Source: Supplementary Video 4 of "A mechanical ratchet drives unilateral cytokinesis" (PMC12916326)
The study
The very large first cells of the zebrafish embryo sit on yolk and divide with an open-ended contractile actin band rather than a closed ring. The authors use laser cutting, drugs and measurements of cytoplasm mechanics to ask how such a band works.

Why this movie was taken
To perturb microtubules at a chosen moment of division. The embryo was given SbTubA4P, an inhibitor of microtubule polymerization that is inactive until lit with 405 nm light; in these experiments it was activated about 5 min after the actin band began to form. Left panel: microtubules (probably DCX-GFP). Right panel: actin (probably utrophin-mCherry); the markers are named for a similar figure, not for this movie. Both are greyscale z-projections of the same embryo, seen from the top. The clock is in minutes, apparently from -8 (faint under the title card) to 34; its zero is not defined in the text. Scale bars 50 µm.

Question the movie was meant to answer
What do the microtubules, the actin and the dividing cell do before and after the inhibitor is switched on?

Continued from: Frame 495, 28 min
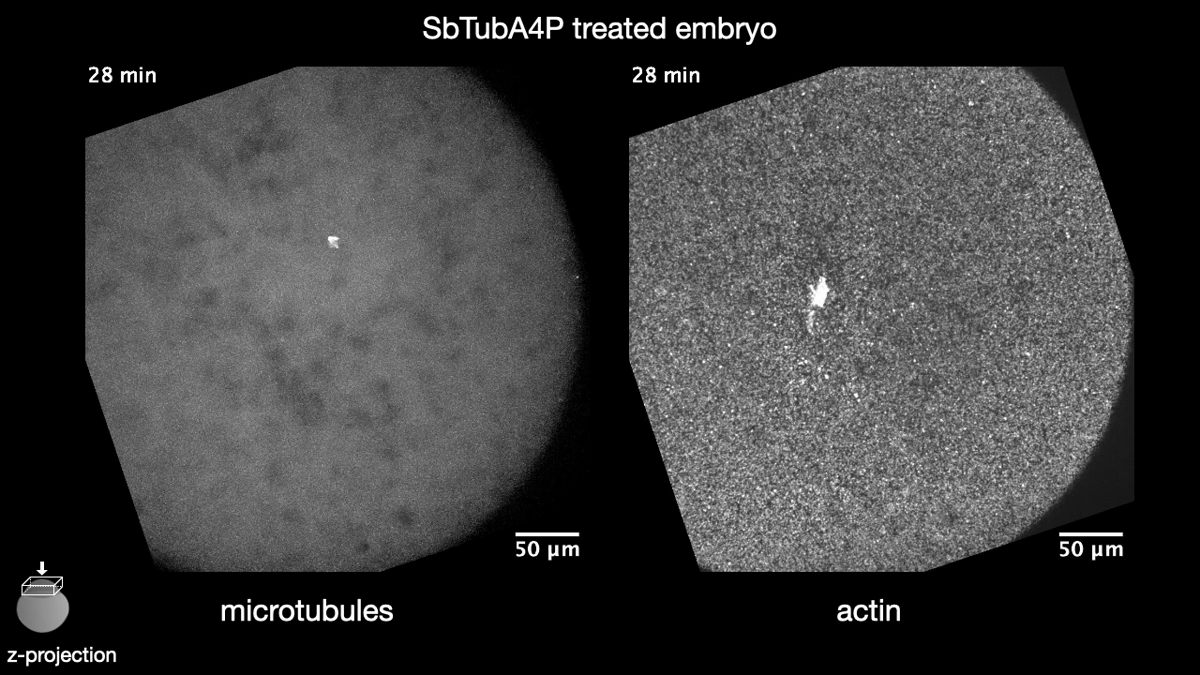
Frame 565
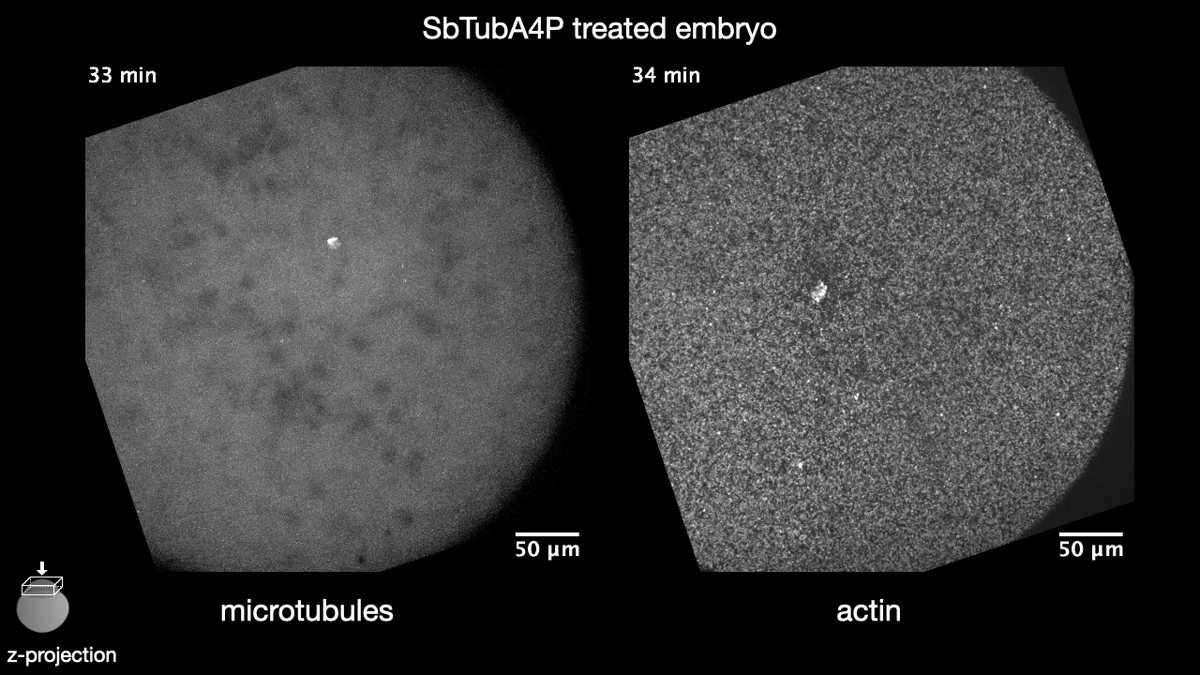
The cell is now clearing the last of its failed band and stays undivided, as far as this surface view shows. The clump's thin tail disappears between 29 and 30 min. Its body then shrinks from about 25 to 15 µm without moving, and by 34 min it is dimmer and grainy. Gathering alone should keep it bright, so filament turnover has probably overtaken the condensation I proposed, although a flattening membrane pocket could also contribute.

A small actin-poor patch persists beside the clump. Local pulling or competition for actin might cause it, but it does not grow into a new stripe.

The microtubule reporter remains a haze without asters, and the polar-body-like spot persists. From about 32 min, however, two tiny puncta some 13 µm apart emerge well away from the furrow and brighten. With cortical actin still low, as in the earlier presumed mitosis, these could be a centrosome pair gathering a little reporter or short microtubules.

The sequence supports a continuing need for microtubules after the band forms, through anchorage, signalling or both, although without a light-only control photodamage cannot be excluded here.

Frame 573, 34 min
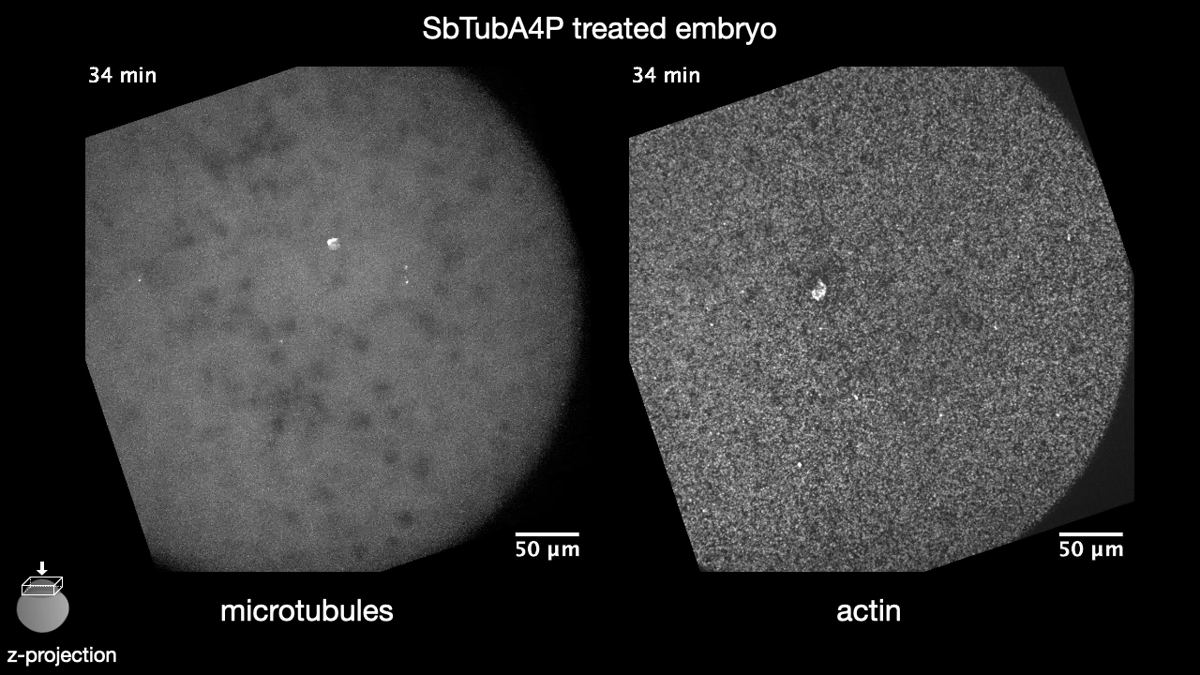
The cell has settled into an undivided state, and this last minute brings little change at the cortex. The actin clump, the last obvious remnant of the band, stays in place at about 15 µm across. Its centre looks slightly emptier, but a change that small cannot distinguish filament loss from a membrane pocket opening. The actin-poor patch beside it still fits local depletion or residual pulling better than a new furrow signal, which should spread into a stripe.

The two puncta in the microtubule reporter keep brightening, and a third stands out on the other side of the former furrow at the same level. The pair lies about 100 µm and the single one about 115 µm from the old midzone, one set in each half that an aster once filled. That near-symmetry suggests centrosomes of the two daughter halves, one already split into a pair, more than random aggregates, though this is unproven without a centrosome marker. None has radiating fibres, so long microtubules still appear blocked. The cell may thus continue its centrosome and cell cycles while the cortex shows no sign of preparing another division.

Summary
The early zebrafish cell cannot be encircled by a ring, so paired microtubule asters mark a plane and the cortex builds an open-ended actin band there. At -8 min the asters were small and flanked an anaphase central spindle. They grew at a steady 20–25 µm/min and met at a microtubule-poor seam. From about -4 min cortical actin cleared along that seam and a middle line assembled, lengthening at both ends.

The inhibitor was activated at 0 min. Aster fibres faded from 1.5 min and were gone by about 3.5 min, while bundles at the furrow, probably its microtubule array, brightened, peaked near 3.5 min and were lost by 7.5 min. The middle actin line sharpened, probably through myosin-driven compaction. The band retreated from about 275 to 230 µm between 9 and 11 min, paused until 14 min, then shortened to 175 µm by 17 min as it went slack. It was cut and fragmented to 50 µm by 22 min and condensed into a clump, 15 µm across by 34 min. No second band appeared, and the cell looked undivided. Cortex-wide actin dipped twice, near 10–14 min and after 26 min, so the cell cycle probably continued.

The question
Partly answered. Before activation, the asters grew, met and preceded the actin band (-8 to -1 min). Afterwards, the asters vanished first (1.5–3.5 min), then the furrow bundles (5.5–7.5 min), while the band stayed intact and compacted until about 8 min, then shortened in two steps and disintegrated (8–34 min). Sustained division therefore appears to need microtubules after the band has formed, although existing actin outlasts the asters by several minutes. The cause is not settled: lost anchorage, lost signalling or both would fit, and the cell-cycle state changes at the same time. This is one embryo without a light-only control, the pulse hides events at 0 min, and a top view cannot show depth. In the authors' side view of another treated embryo, the furrow sinks and then springs back to the surface, which supports regression here.

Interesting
1. Actin over the whole cortex rises and falls with a period near 20 min, although asters and division are lost. A second treated embryo dips and recovers too, and an interphase-arrested one does not, so this is probably the mitotic clock. Fairly sure; image chromosomes or a Cdk1 sensor alongside cortical actin.

2. The band's two steps follow that cycle: it compacts and retreats as cortical actin falls, and slackens as actin recovers, when new asters would normally stabilise it. The timing is clear, the cause a guess; repeat the activation in interphase-arrested embryos, track cytoplasmic stiffness with magnetic beads, and image myosin.

3. From 32 min microtubule puncta emerge about 100 µm on either side of the old midzone, a close pair on one side and a single one on the other. They may be centrosomes still duplicating without asters. Moderate to low confidence; image a centrosome marker, and wash out or switch off the drug to see whether asters regrow from them.

